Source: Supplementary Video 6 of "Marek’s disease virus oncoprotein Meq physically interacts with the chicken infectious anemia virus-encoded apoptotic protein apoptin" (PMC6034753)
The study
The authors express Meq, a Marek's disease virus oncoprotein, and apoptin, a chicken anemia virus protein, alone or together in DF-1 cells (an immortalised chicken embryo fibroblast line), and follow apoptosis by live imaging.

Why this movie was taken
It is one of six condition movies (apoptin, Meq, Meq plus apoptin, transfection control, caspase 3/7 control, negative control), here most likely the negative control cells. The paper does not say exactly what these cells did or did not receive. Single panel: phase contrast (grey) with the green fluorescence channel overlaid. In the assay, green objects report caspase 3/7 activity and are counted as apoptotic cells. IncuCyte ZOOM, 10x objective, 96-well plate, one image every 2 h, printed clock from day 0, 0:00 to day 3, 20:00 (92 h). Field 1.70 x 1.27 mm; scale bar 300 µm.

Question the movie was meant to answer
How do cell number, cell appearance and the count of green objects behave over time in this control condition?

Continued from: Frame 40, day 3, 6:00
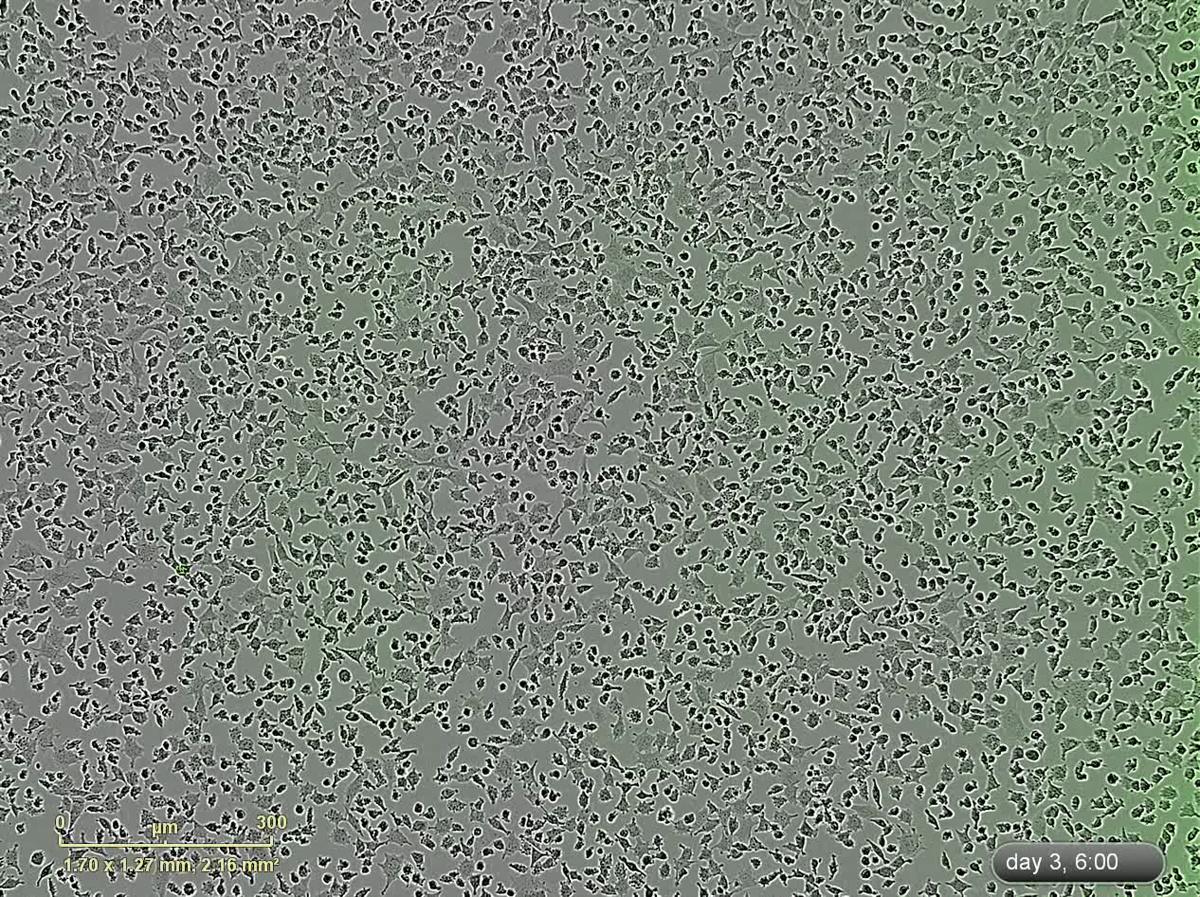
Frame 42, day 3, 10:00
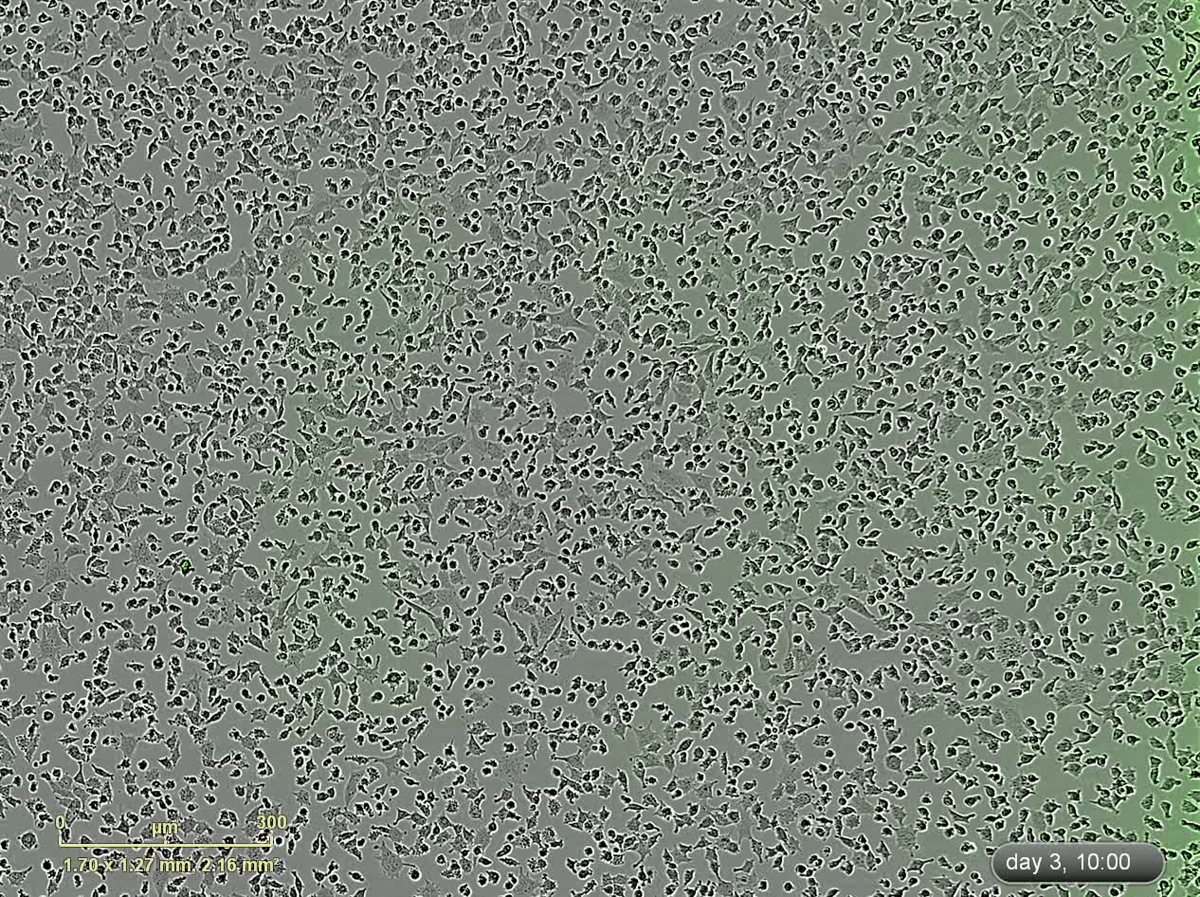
The fibroblasts keep retracting slowly about 36 h after it began. In the close-up, many cells at 10:00 are compact and rounded, with fewer pale, drawn-out cells than at 6:00, while broad granular cells and a few long spindles persist elsewhere. Bare substrate grows from about 5.5 to 6.5% of the field, so the flattening at 4:00 was temporary. Individual cells probably still build and release adhesions, since gaps open and close and neighbours regroup, but tension or weak attachment keeps winning over spreading. Numbers look similar, so most cells stay attached. With so many compact cells, smooth round ones are now poor evidence of mitosis; some could be loosening or losing viability without caspase activation.

The reporter-positive object in the lower left roughly doubles in signal at 8:00, when it lies on a pointed, attached-looking cell, and is dim again at 10:00. It moves about 15 to 25 µm per interval. This brightness swing is too large to read as steady accumulation of cleaved reporter; turning or focus may contribute. No other cell is evidently positive, so executioner activity remains at baseline.

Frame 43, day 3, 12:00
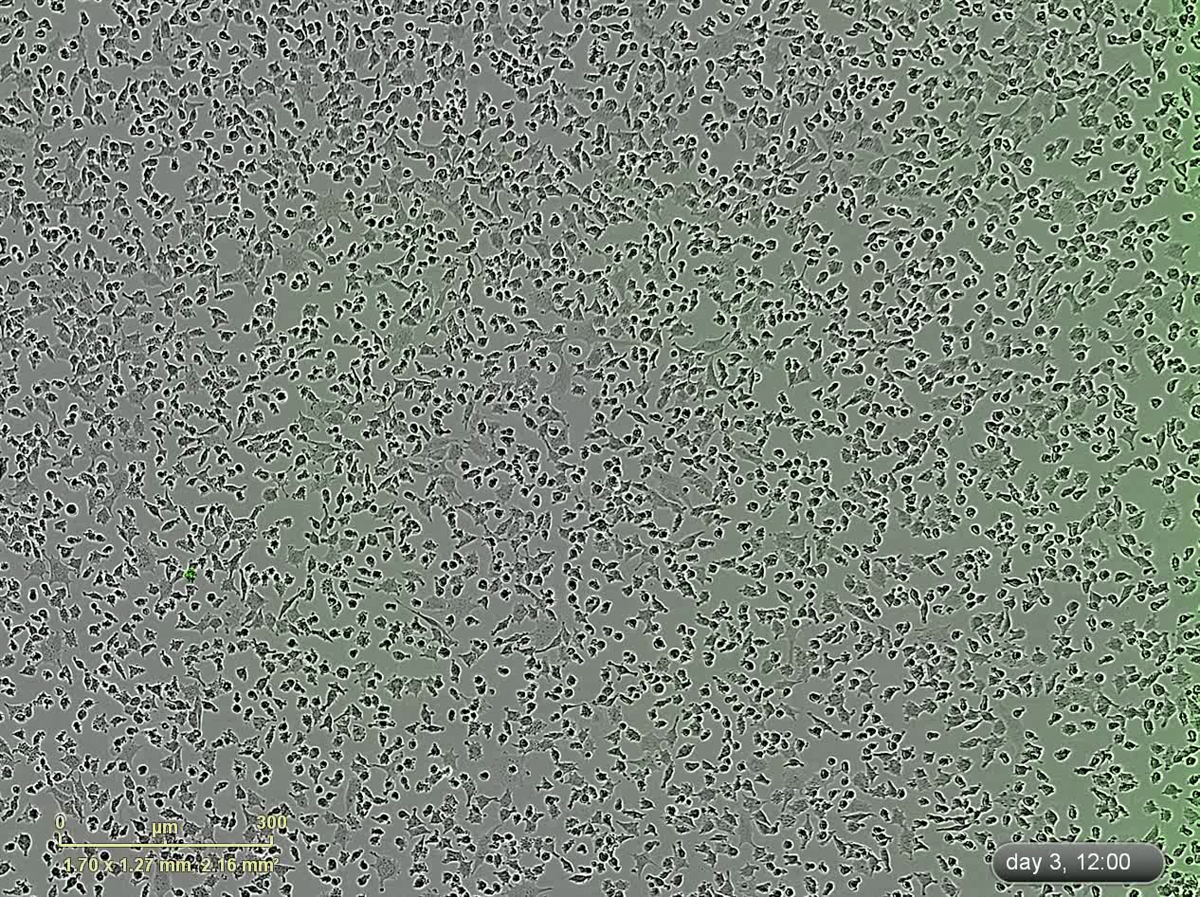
The fibroblasts lose more spread area about 38 h after retraction began, with bare substrate growing from about 6.5 to 7.5% of the field. In the close-up, one long spindle keeps its shape and nearly its place, and several broad, granular cells also persist, while compact neighbours regroup and the gaps between them widen. The anchored cells probably keep mature adhesions that resist contractile tension, whereas the compact ones hold on by fewer or weaker contacts and shift locally without respreading. Numbers look similar, so even these weakly spread cells mostly stay attached.

The reporter-positive object in the lower left is about three times as bright as at 10:00, back to its 8:00 level. It moves little more than the field itself, so it is staying with its surroundings during this interval. A cell accumulating cleaved reporter could brighten this way, but so could a trapped remnant turning or returning to focus, and its brightness has already swung both ways. No other positive cell is evident, so executioner activity remains at baseline.

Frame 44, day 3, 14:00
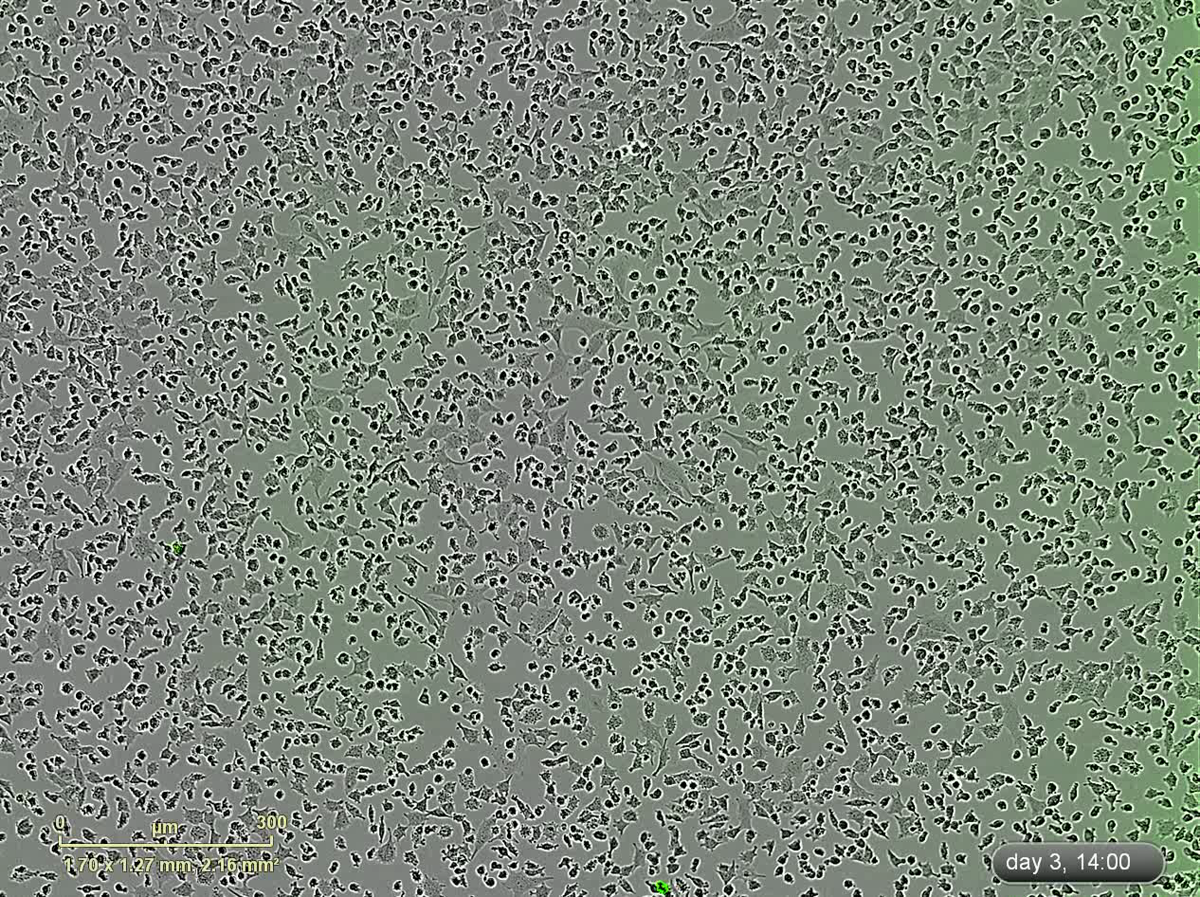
The fibroblasts remain contracted about 40 h after retraction began, with slightly more bare substrate and no recovery or mass detachment. In the close-up, a few broad, granular cells keep their relative places and some cells look slightly flatter, but compact neighbours still regroup and bare gaps persist, so tension or weak attachment probably still limits spreading. A small bright clump in the upper middle may be cells rounding up and lifting above the layer, a local loss at most.

The lower-left reporter-positive object moves about 40 µm, roughly twice the field shift of about 18 µm, so it is also moving relative to the layer; it could be crawling, or be carried by neighbours. A second, bright object now appears at the lower edge, just inside the border. The field shift alone could have brought it into view, so it need not be newly apoptotic. Its size and brightness resemble the old elongated remnant. If it is that remnant, the lower-left object is separate, which makes one newly positive cell more plausible. Either way, executioner activity shows no general rise.

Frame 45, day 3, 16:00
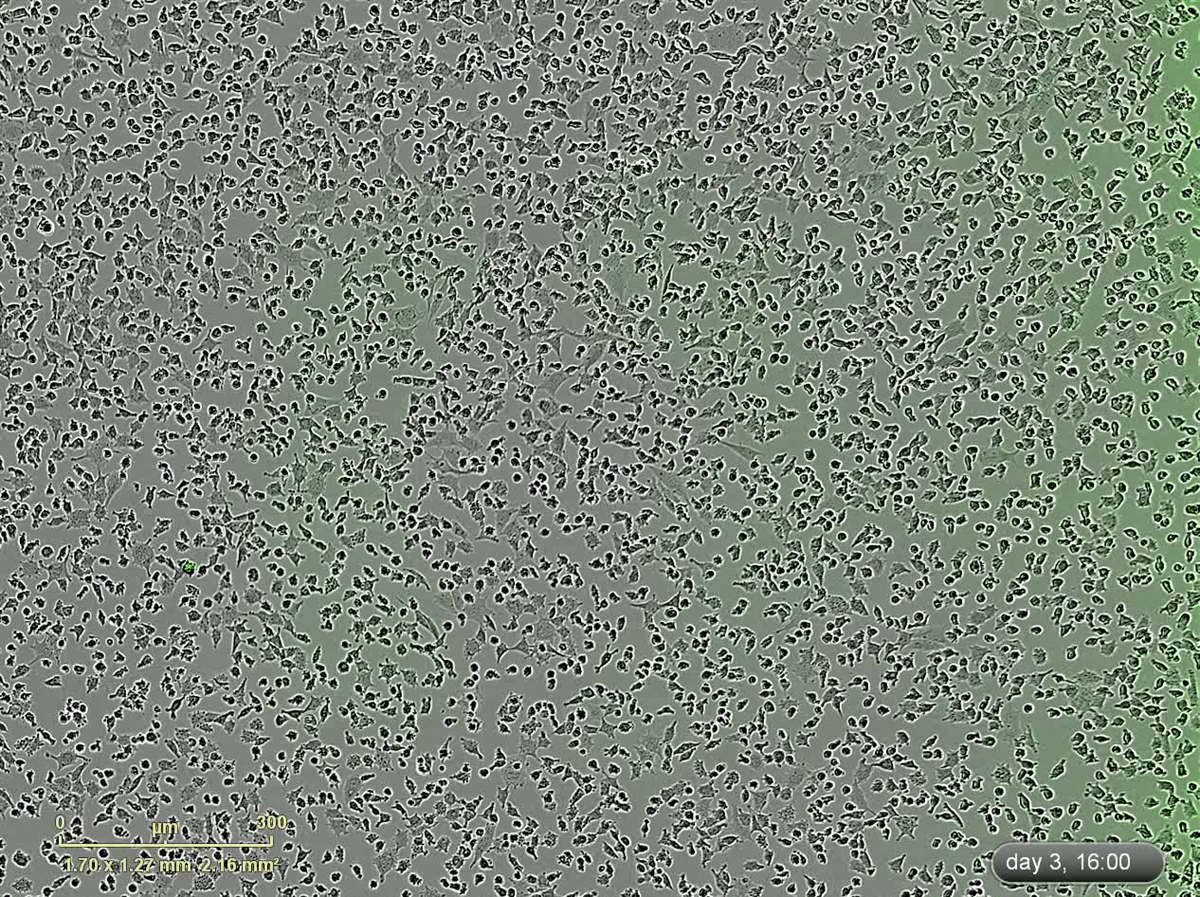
The fibroblasts remain contracted about 42 h after retraction began, and bare substrate still creeps up, to about 8.5% of the field. In the close-up, a few pale, granular cells and drawn-out spindles persist, while compact neighbours change shape and regroup around them. Local rearrangement still suggests many cells are alive and remodelling their adhesions, although none regains spread area for long. Paired round cells remain, but could be daughters or simply touching compact cells. The clump in the upper middle is less bright and looser, with rounded cells still there, so it probably reflects cells rounding and shifting on the layer; any loss is small.

The lower-left reporter-positive object moves roughly 30 µm, about twice the downward field shift, and its signal stays at the higher level reached at 12:00. It coincides with a compact cell touching its neighbours, so it may crawl or be pushed by them. The lower-edge object is gone, probably carried past the border by the same shift. No new positive cell appears, so executioner activity stays at baseline.

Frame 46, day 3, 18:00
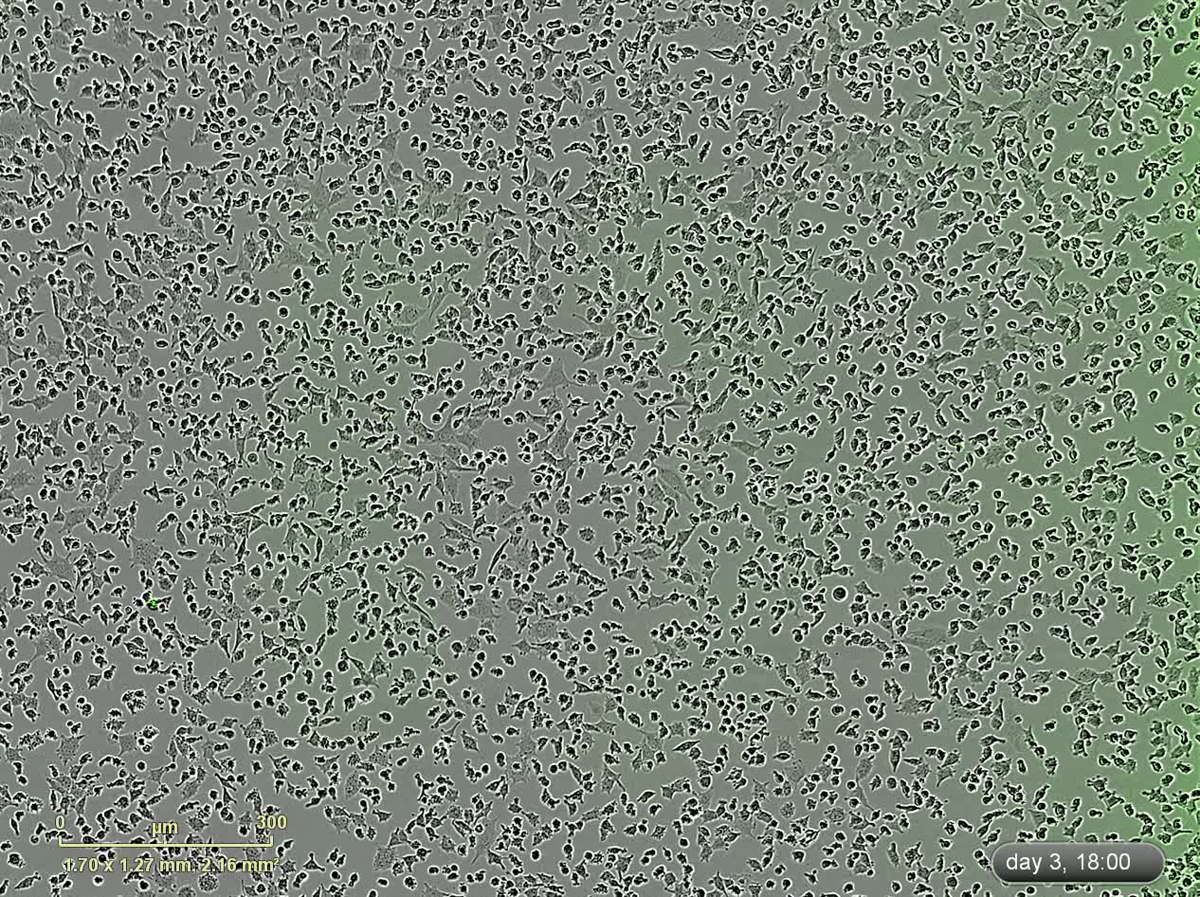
The fibroblasts go on losing spread area about 44 h after retraction began, with bare substrate rising from about 8.5 to 9.5% of the field and no mass detachment. Several broad, granular cells keep nearly the same places, so their adhesions still hold and the field has shifted little. Compact and knobbly neighbours regroup around them, widening the gaps in the close-up. Some of these cells probably still remodel their contacts, but weakly attached or dying ones could also be passively displaced. Numbers look similar, so the culture is shrinking its footprint rather than visibly growing or emptying.

The lower-left reporter-positive object moves roughly 70 µm while the field and the flat cells barely move, passing a large flat cell it had lain beside. It is therefore not a cell dying firmly in place. A loosely attached dead cell or remnant being carried fits, and so would a motile cell carrying fluorescent material, since fibroblasts can crawl this fast. A very faint fleck of signal among compact cells in the close-up could be early caspase activation or background, and needs to persist to count. Executioner activity therefore still shows no general rise.

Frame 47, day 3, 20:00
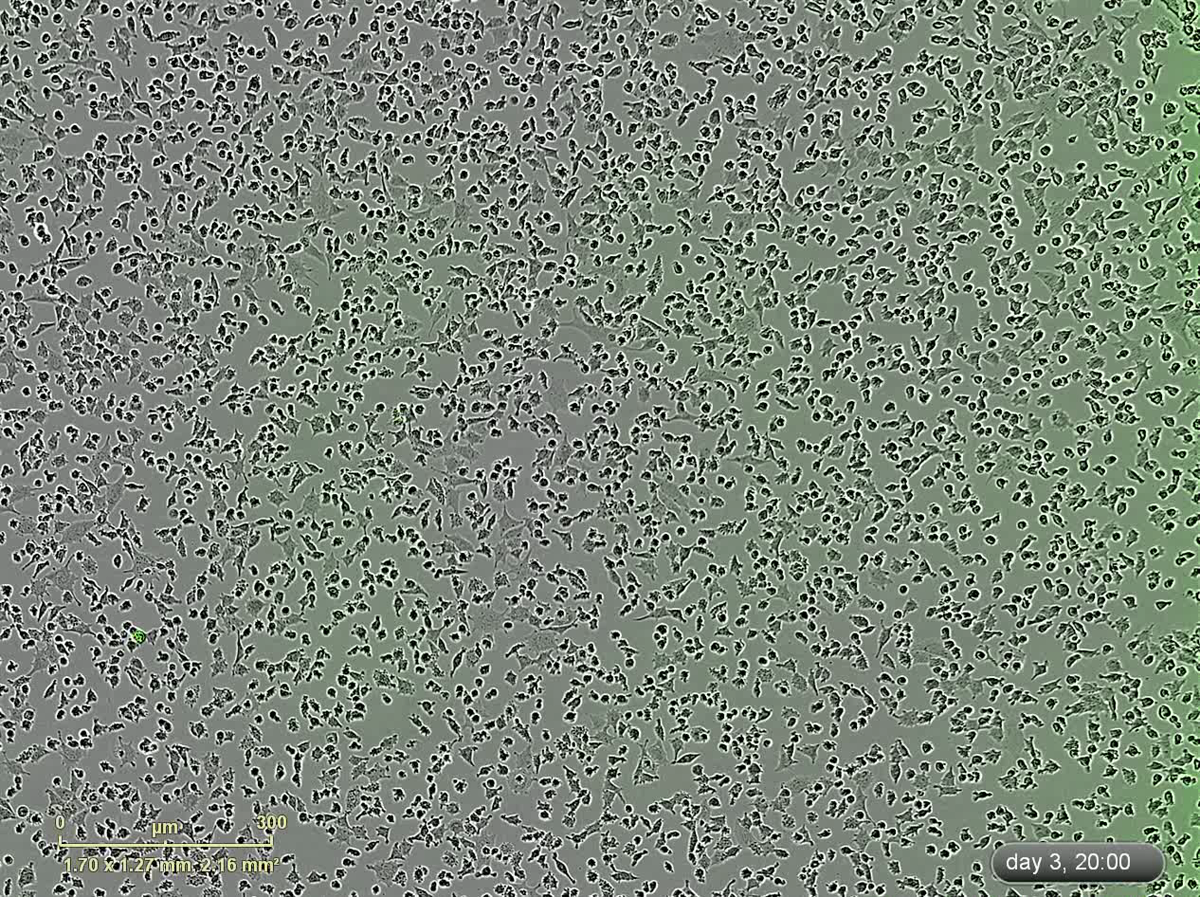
The fibroblasts end the movie contracted, about 46 h after retraction began, and spread area is still slowly declining, with bare substrate near 10% of the field. The close-up shows some pale, pointed, granular cells beside compact neighbours, so some still protrude and hold adhesions. A bright clump near the left edge, visible for several hours, is probably a few cells lifting from the layer, a small local loss.

The lower-left reporter-positive object brightens clearly and moves about 50 µm, some 35 µm more than the field. Its signal lies on a compact cell body and is about three times what it was when first seen at day 3, 4:00, which fits one positive cell, dead or dying and loosely attached; autofluorescent material is not excluded. The faint fleck seen at 18:00 is not evident now. Another faint fleck, left of centre, is too weak to count.

Over 92 h, these cells spread, proliferated to near confluence, then contracted, with at most two distinct positive objects at a time. The movies of the other five conditions show tens of positive objects by now, including both other controls. Either these cells die far less, or they lack the reporter; if so, the low count is not a measure of their health.

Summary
DF-1 fibroblasts balance actin-driven spreading on adhesions against actomyosin tension, and divide while they have room and nutrients. Executioner caspases stay off unless apoptosis is triggered. Here the subconfluent cells first elongated and lost most of their early rounding (day 0, 0:00 to 12:00). They then multiplied into a nearly continuous layer by day 1, 12:00, with frequent round, probably mitotic, cells.

From about day 1, 20:00 the cells pulled in. The contraction often looked static between single images, but it progressed almost steadily to the end: cell-free substrate, estimated conservatively, grew from under 1% of the field at day 1, 22:00 to about 2% at day 2, 14:00, 4% at day 3, 0:00 and 10% at day 3, 20:00. Cell bodies stayed numerous, so loss of spread area explains the gaps better than mass detachment. The same late compaction occurs in the other five conditions' movies, mostly beginning later, so it is not specific to this well. Crowding or spent medium is a plausible trigger, but a guess. Reporter signal stayed confined to one or two distinct objects.

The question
The movie answers this partly. The count of distinct reporter-positive objects is clear: one at day 0, 0:00 (plus one very faint cell), one at day 2, 4:00, two at day 2, 20:00, and one at day 3, 10:00 and 20:00. One is an elongated body present from the start, probably a remnant or debris; one or two others look like single cells that became positive. Cell number rises clearly to day 1, 12:00; by-eye counts in a few small patches suggest it rises further, by roughly a third, up to about day 2, 12:00, then changes little. Retracted cells are easier to count, so that later rise is approximate. Appearance goes from spread to contracted, so late rounding does not track reporter signal.

The very low count matches the paper's legend for Video 6, in which apoptosis was not observed. The other five movies, including the transfection and caspase controls, each show from under thirty to over a hundred green objects at the end. If this well received no reporter reagent, its low count would say nothing about apoptosis, and the movie cannot show whether it did.

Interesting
1. Contraction without reporter signal. Cells lost spread area for about 48 h, which could be reversible tension or weakened adhesion in living cells, or caspase-independent decline. The contraction is certain; its uncoupling from caspases holds only if the reporter was present. Tests: replace the medium, inhibit ROCK, measure pH and glucose, add a membrane-integrity dye, and use staurosporine to prove the reporter works in this well.

2. Flat cells that resist. A minority stayed broad and granular among compact neighbours to the end. They could have stronger adhesions, or be senescent or polyploid. Their persistence is fairly certain, their identity a guess. Tests: stain paxillin and senescence-associated β-galactosidase, and measure DNA content.

3. A plate-wide contraction pulse. Cells contracted at day 0, 16:00 and were spread again by 18:00, and the same happened at the same time in all six movies, with a smaller pulse at day 3, 2:00. In the other five, many green objects first appear at day 0, 16:00, so liquid or reagent addition then is plausible; cooling alone is another option. I am confident the pulse is real and shared, and unsure of its cause. Tests: check the plate-handling log and temperature, and repeat with a mock addition imaged every few minutes.

